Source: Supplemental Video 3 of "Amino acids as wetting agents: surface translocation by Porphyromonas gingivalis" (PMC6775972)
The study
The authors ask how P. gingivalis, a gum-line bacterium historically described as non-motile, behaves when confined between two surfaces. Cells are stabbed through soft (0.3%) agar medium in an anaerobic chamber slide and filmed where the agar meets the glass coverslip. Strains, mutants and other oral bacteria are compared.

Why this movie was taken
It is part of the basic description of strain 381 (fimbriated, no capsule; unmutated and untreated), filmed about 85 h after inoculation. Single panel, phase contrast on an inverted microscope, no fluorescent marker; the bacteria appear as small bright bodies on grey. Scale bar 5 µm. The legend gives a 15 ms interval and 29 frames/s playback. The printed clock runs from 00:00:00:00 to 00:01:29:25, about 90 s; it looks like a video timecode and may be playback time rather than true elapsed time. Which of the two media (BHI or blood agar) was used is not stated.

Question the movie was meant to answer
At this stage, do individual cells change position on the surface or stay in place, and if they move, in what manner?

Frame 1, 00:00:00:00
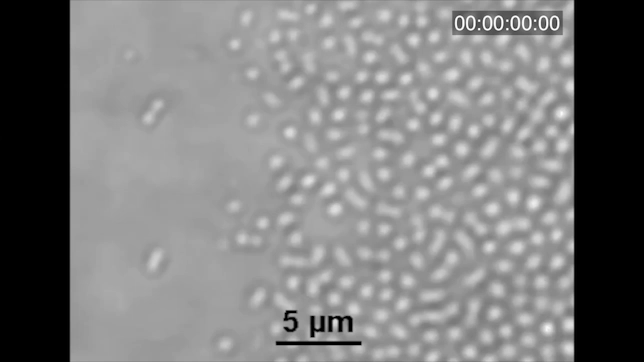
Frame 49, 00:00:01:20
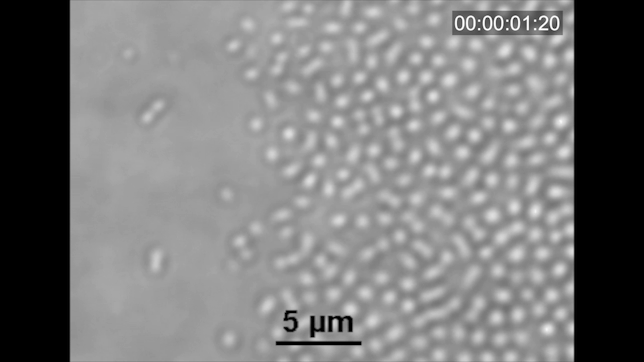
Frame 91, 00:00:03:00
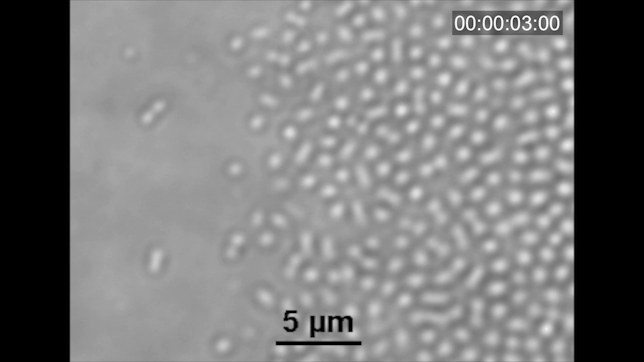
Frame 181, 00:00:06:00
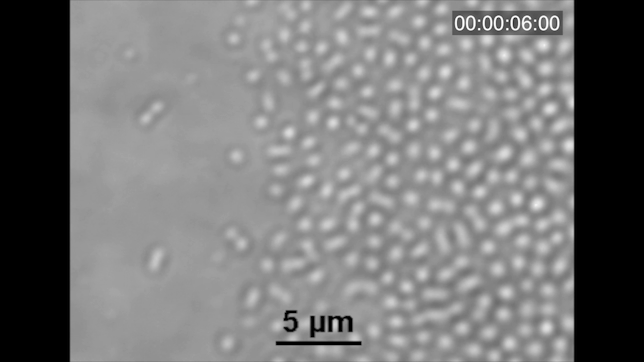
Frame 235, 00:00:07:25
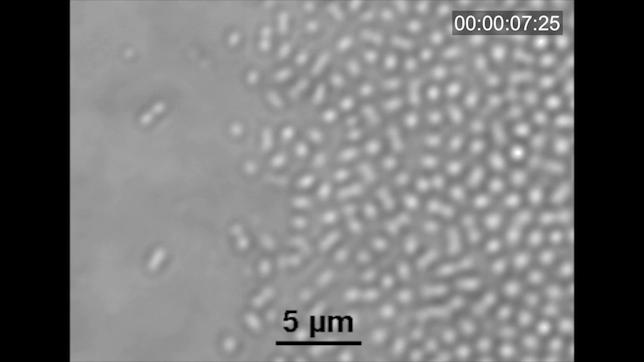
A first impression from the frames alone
Two edge cells occupy the same sites for almost the whole film and may pin the margin. Seen: a round edge body appears at almost the same upper-margin site in nearly every sheet from frame 1 to 2503, and a second one just inside it does so in most sheets, apart from a small common shift similar to the reported view drift. Cells around them change completely. The notes report fixed bodies only within short windows and stress that holds are brief. Inference: there may be two classes of contact, short-lived tethers and very long ones, and a few long-held cells could set where the margin sits and explain why it neither spreads nor retreats. Alternatively, a favourable patch of glass may be reoccupied by successive cells.

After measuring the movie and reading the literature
A few bacteria stay put while neighbours shuffle
In one film of a restless single layer of gum bacteria, 8 of 201 cells stayed at or near one spot for all or nearly all of the film while their neighbours kept changing, but six of the eight were not the edge cells first noticed, and no sign was found that such cells hold the edge in place.

The layer of P. gingivalis in this film rearranges constantly, yet a few members hardly travel. The first reader noticed two at the upper margin and asked whether they were the same cells throughout and whether they fix the edge.

The edge claim fares worst. With held cells removed, the margin is no steadier near A and B than far away. In the four valid comparisons it fluctuated more, not less, while another edge cell was held, and after A left it moved slightly outward, within ordinary variation. Only the rows beside A were unusually quiet. With one margin and one release, a weak effect could be missed.

The persistence claim holds. The outer cell, A, draws an unbroken line from frame 1 to 2496; the inner one, B, is followed in all of about 300 distinct images. Each kept its own brightness, and no other body came near enough to be confused with it. A favoured patch of glass visited by successive cells would need vacancies or swaps, and none appear.

They are not frozen. A wandered about 0.35 µm round its site and B shifted stepwise. At frame 2501 A came loose and moved inward, so A at least was not simply stuck debris. Six other bodies, mostly deeper in the layer, were held from beginning to end: eight of 201 cells in all, against essentially none in shuffled image order. Per cell present, long holds were commoner near the edge, but on five tracks, two of them pieces of A and B.

Complete neighbour turnover argues against simple caging, the paper's account of its slow tracks. Hold lengths have a broad tail that neither one nor two exponentials fit, and tracking breaks long holds, so two classes of contact are not shown. Release beyond A is not established: automatic following took only 2 of 19 long holds away from their site.

The best reading is attachment through flexible contacts. This is inferred; the contact, its number, any role of fimbriae and the cells' viability are untested. Multi-tether holding with confined jitter is known for cocci on glass, and a stationary minority in a moving layer for Bacillus swarms. The source paper states that some cells lose movement and attach, plots compact tracks, and shows late motionless cells beside moving ones; I found no tracked whole-film holds or release there. One body in Video 1 behaves similarly.

So the observation stands, its edge significance does not, and the result is a modest new case of a known behaviour.

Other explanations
1. Patch of glass reoccupied by successive cells: about 3%. Against: no vacancy, constant brightness, steps far below the distance to the next candidate.
2. Caging by neighbours (the paper's reading of its slow tracks): about 12% for these cells. For: neighbours are close in the interior. Against: A faces open agar, neighbours turn over, and lone cells outside the layer also jitter in place. It may explain many short holds.
3. Dead cells or debris stuck passively: about 15%, chiefly stiff C and very bright G. For: Supplemental Fig. 1I,J shows dead cells in late aggregates. Against, for A only: it left and then moved like its neighbours. Viability cannot be seen.
4. Held edge cells pin the margin: about 5%. First, the tests that came out against it: with held cells removed, margin spread does not rise with distance from A/B (Spearman 0.14, p=0.50, 25 overlapping rows). In the 4 valid held/unheld comparisons the margin fluctuated MORE while a cell was held (15.0 v 12.1, 32.2 v 28.1, 12.3 v 6.8, 14.0 v 10.3 px). Six further comparisons at A's and B's rows are invalid because A or B was there throughout almost all of it. After A left, the margin moved 8 px outward (null 5-95%: -12 to +10), with only 22 images remaining. For it: rows beside A had the lowest spread (7-12 px, others 12-21), rows beside B did not. One margin, one release: a weak effect could be missed.
5. Drift, splice or display artefact: under 2%.

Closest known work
Nearest: PMC5491521 (opened, passages): coccal bacteria on glass held by several reversible tethers that detach and re-attach, giving confined jitter (mostly under 250 nm) with slow displacement. Same kind of motion; here the species differs, jitter is larger, the cells sit in a moving crowd, and one leaves.
PMC6775972 (source, opened in part): same strain and stage; attachment stated in words, slow confined tracks plotted.
PMC9200279 (opened, passages): a few immotile matrix-making cells in Bacillus subtilis swarms seed stationary aggregates. Stationary minority in a moving layer is shared; here I did not see or measure lasting aggregation round A or B.
PMC7847538 (opened, passages): same lab, strain 381 and ppad mutant; no residence or tether measurement in the passages returned.
PMC9505793, PMC7042694 (not opened, search openings only).
Left as new: single-cell tracks of whole-film holds, and one release, in a moving P. gingivalis layer.

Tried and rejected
Reoccupied site: rejected. Drift: rejected. Holding confined to the edge: rejected, as 11 of 16 tracks of 80 images or more lie at x of 320 or higher; but the rate per cell is higher near the edge. Two clean residence classes: not shown. Margin pinning: no support, low power. Frequent release and capture: not established. fimC mutant: unresolved. Could not be run: labelled fimbriae, interference reflection, viability. First registration script failed and was rewritten. Time per image is unsettled (15 ms in the legend, 90 s on the clock, 240 s in Fig. 1).

